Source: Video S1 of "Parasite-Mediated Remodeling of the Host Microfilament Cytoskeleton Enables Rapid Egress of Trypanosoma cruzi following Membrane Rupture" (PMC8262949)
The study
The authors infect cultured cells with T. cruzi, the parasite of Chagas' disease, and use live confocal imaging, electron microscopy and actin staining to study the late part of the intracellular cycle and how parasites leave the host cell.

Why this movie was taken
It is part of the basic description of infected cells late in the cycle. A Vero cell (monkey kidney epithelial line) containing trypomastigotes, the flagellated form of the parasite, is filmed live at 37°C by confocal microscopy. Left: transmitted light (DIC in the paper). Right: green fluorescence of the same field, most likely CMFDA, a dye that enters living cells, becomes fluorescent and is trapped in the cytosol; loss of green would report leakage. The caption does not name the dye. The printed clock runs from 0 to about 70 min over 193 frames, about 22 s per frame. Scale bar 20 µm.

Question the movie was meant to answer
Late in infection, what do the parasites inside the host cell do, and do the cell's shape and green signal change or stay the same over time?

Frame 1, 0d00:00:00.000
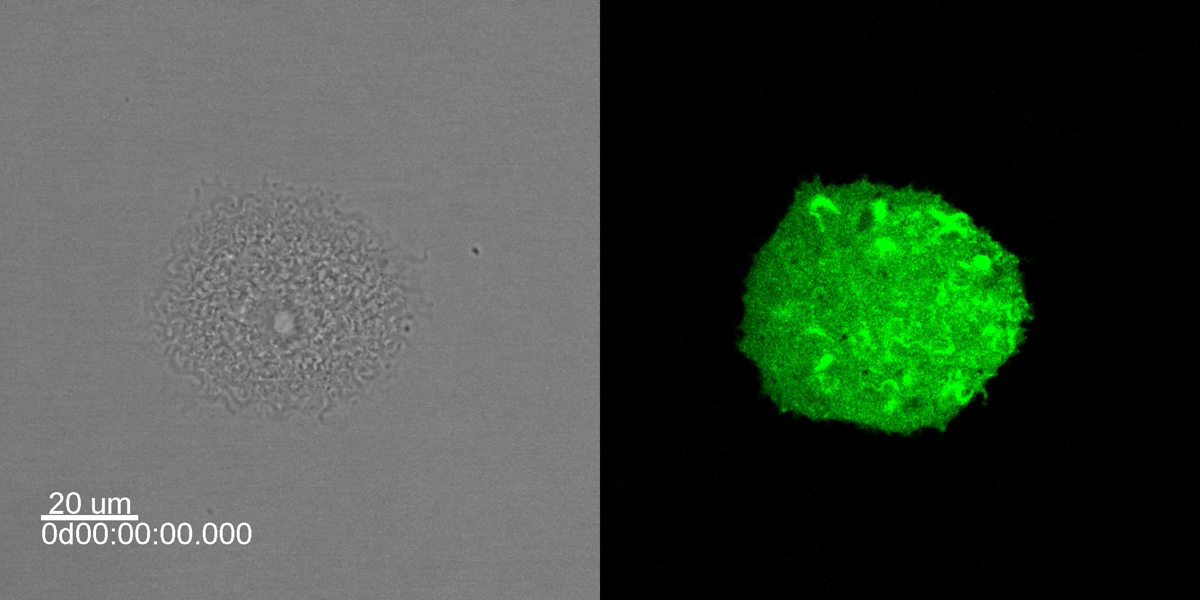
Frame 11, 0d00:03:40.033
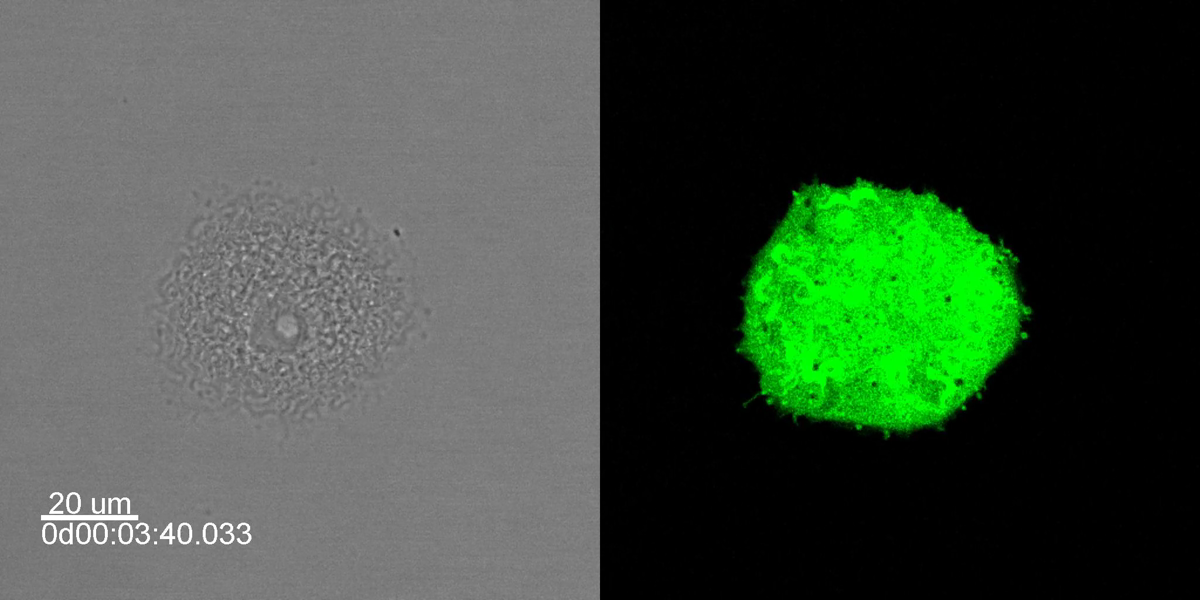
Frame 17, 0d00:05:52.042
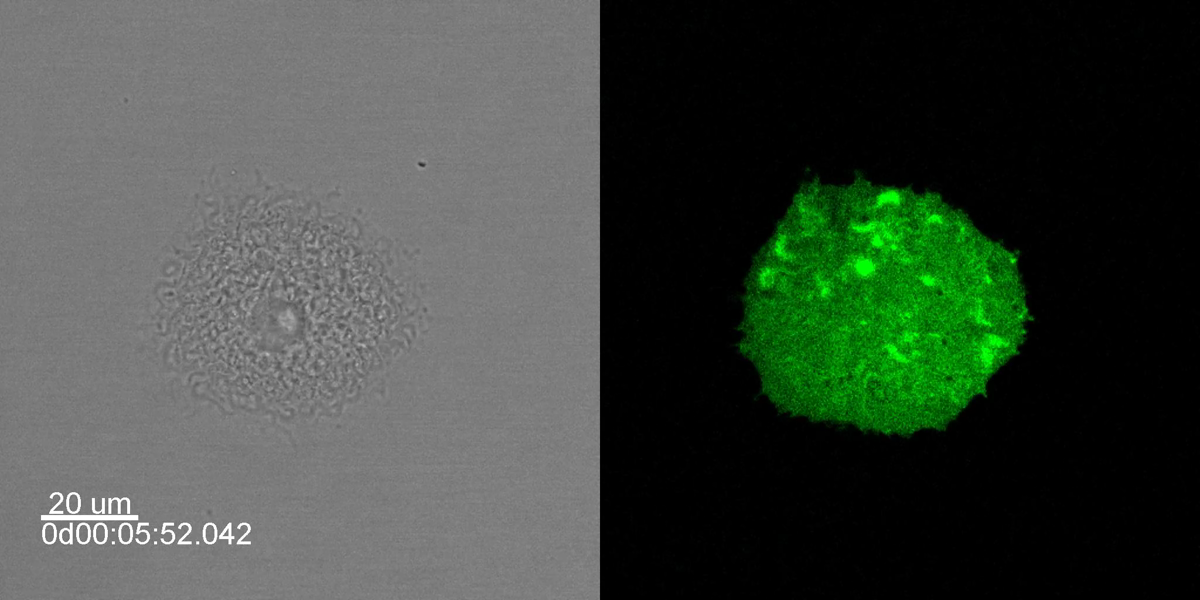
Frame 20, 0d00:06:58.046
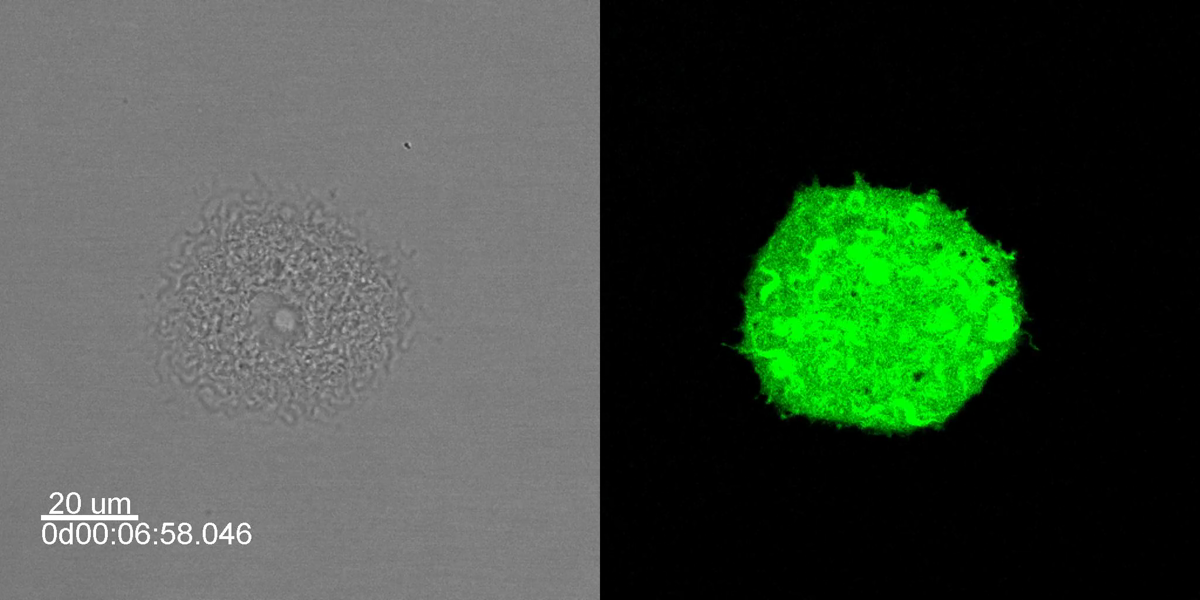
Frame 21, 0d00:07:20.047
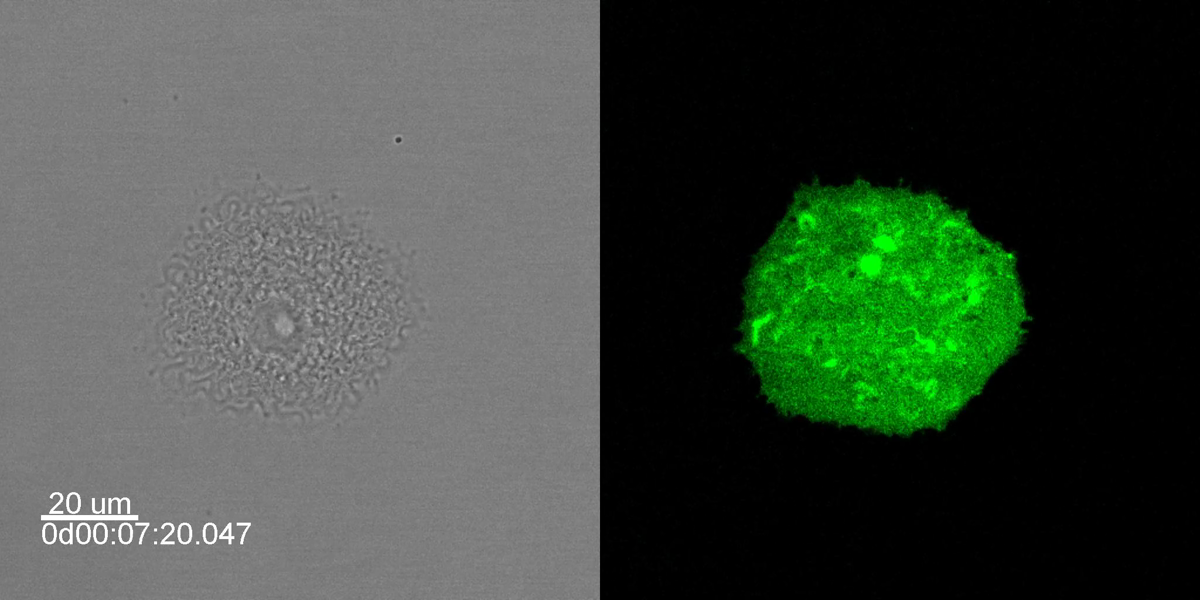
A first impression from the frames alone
Rounded dye-bright bodies recur at one interior site across about an hour. A compact, uniformly bright body or small group lies in nearly the same part of the upper interior at 0:00, 5:52, 7:20, 44:00, 45:50, 55:22 (row of three), 57:56 and 63:48, while curved bodies change place at every exposure. Several of the clearest sightings are in dim exposures, which probably sample a slice low in the cell. The notes credit one site with about 14 minutes, but the recurrence may span most of the record. The site stays roughly put while the nucleus-like centre drifts, so the bodies may be held by the basal cortex or substrate side rather than by the nucleus. Candidates are non-dividing or delayed amastigotes, resting trypomastigotes, or a host compartment that collects dye. A resident population that stays put amid swimmers would matter for persistence after release. Identity is a guess, and continuity between sightings is not shown.

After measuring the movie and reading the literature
Round bright bodies linger among swimming Chagas parasites
In one cell packed with swimming Chagas parasites, a few round, brightly stained bodies keep reappearing along an arc beside the nucleus for about 70 minutes; they are most likely parasites that have not become swimmers, though no marker proves it.

Late in infection this host cell is crowded with curved trypomastigotes that change place at every exposure. Among them are a few compact bodies, brighter than their neighbours and about 3.8 by 3.0 µm, the size of amastigotes. The first reader thought they recur at one interior site for about an hour.

They recur. Of 235 compact objects, 74 lie within 8 µm of the named site, against 141 of 1,740 elongated ones; swapping the labels within each frame gives at most 45. All thirds of the movie contribute. Nearly as many, 65, lie at a second place to the right, so this is an arc beside the nucleus. Rotating each frame about the nucleus removes the peak (0.46 against at most 0.25 late; 0.44 against 0.30 early).

What persists is the place. Beyond about four minutes recurrence is no higher than in time-shuffled frames, so one enduring body is not shown. The site is empty of detections in 126 of 190 frames, partly because bright exposures saturate.

Other movies divide. In S3 an arc of round bright bodies stays about 25 µm from the nucleus before the membrane breaks and for the 17 later frames tested, while swimmers leave. S2 has none. In S4 bright ovals are plainly parasites once the host opens (Fig. 5), but they have no fixed place (0.17 against a null maximum of 0.19). S4 does have a fixed spot, too small to be a parasite, a warning that the host can hold dye-bright objects. S7 and S8 are too noisy. The arc is therefore seen in two of four testable cells.

The best reading is a minority of amastigotes or intermediate forms that move little and sit beside the nucleus. A dye-rich host compartment is the main rival, helped by a hazy band linking the S3 bodies. No stage or organelle marker was imaged, so identity is inferred and the cause of staying is untested. Holding by the basal cortex has no support: S3's arc shifts with the nucleus. Dormancy is not shown, since the dye was loaded into infected cells.

The source paper says amastigotes and intermediates leave with trypomastigotes, and Figs 3 and 5 display the bright bodies unmarked. Mixed stages in one cell are published, as are non-dividing amastigotes in cells filled with trypomastigotes. A favoured place, kept through rupture in one cell, is the modest remainder.

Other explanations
(a) A host juxtanuclear compartment or granules that take up dye, with or without parasites inside: about 23%. For: hazy band joining the S3 bodies; diffuse patches in S1 medians late on; small fixed spot in S4 for 58 of 86 frames; S3 persistence after rupture fits this equally well. Against: separate parasite-sized ovals in S1 that rearrange between exposures. My one search found no paper on this dye in the Golgi, which is weak evidence.
(b) Coiled, end-on or overlapping trypomastigotes: about 12% as the whole account; likely true of some detections (rings and clumps, frames 131, 150, 160). For: single bodies cannot be followed past about 4 min. Against: elongated objects are not enriched at the site, and label swapping rejects simple crowding.
(c) Focus, saturation or brightness artefact: about 3%. Against: checks.

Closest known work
Nearest: PMC7112235 (opened): amastigotes, some replicating, and intermediate-like forms co-exist with trypomastigotes in one host cell, also by live imaging. Same: the mixture. Left as new: a favoured place within one cell over 70 min, and in one other cell an arc kept through rupture; the passages read give neither.
PMC8262949 (source, opened): amastigotes and intermediates released at egress; no residency or place described.
PMC5906098 (opened): non-dividing dye-retaining amastigotes, one in a cell filled with trypomastigotes. There the dye was put on parasites before invasion; here already infected cells were stained, so brightness says nothing on dormancy.
PMC10128032 (abstract only): amastigotes, called nonmotile, beat a short flagellum.

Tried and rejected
Following single bodies in S1 past about 4 min: recurrence falls to the time-shuffled level. First blob detector (717 hits) was too permissive in saturated frames. The spot detector on S3 picked up trypomastigote pieces after egress, so occupancy maps and nucleus-aligned frames were used. A left-side cluster fell to 9 of 235 under the stricter detector. S4 at first passed the rotation test (0.66 v 0.19); inspection showed one small fixed spot, and with it masked the test fails (0.17 v 0.19). Basal-cortex holding and dormancy: not testable here. One detection run gave no printout and was repeated.

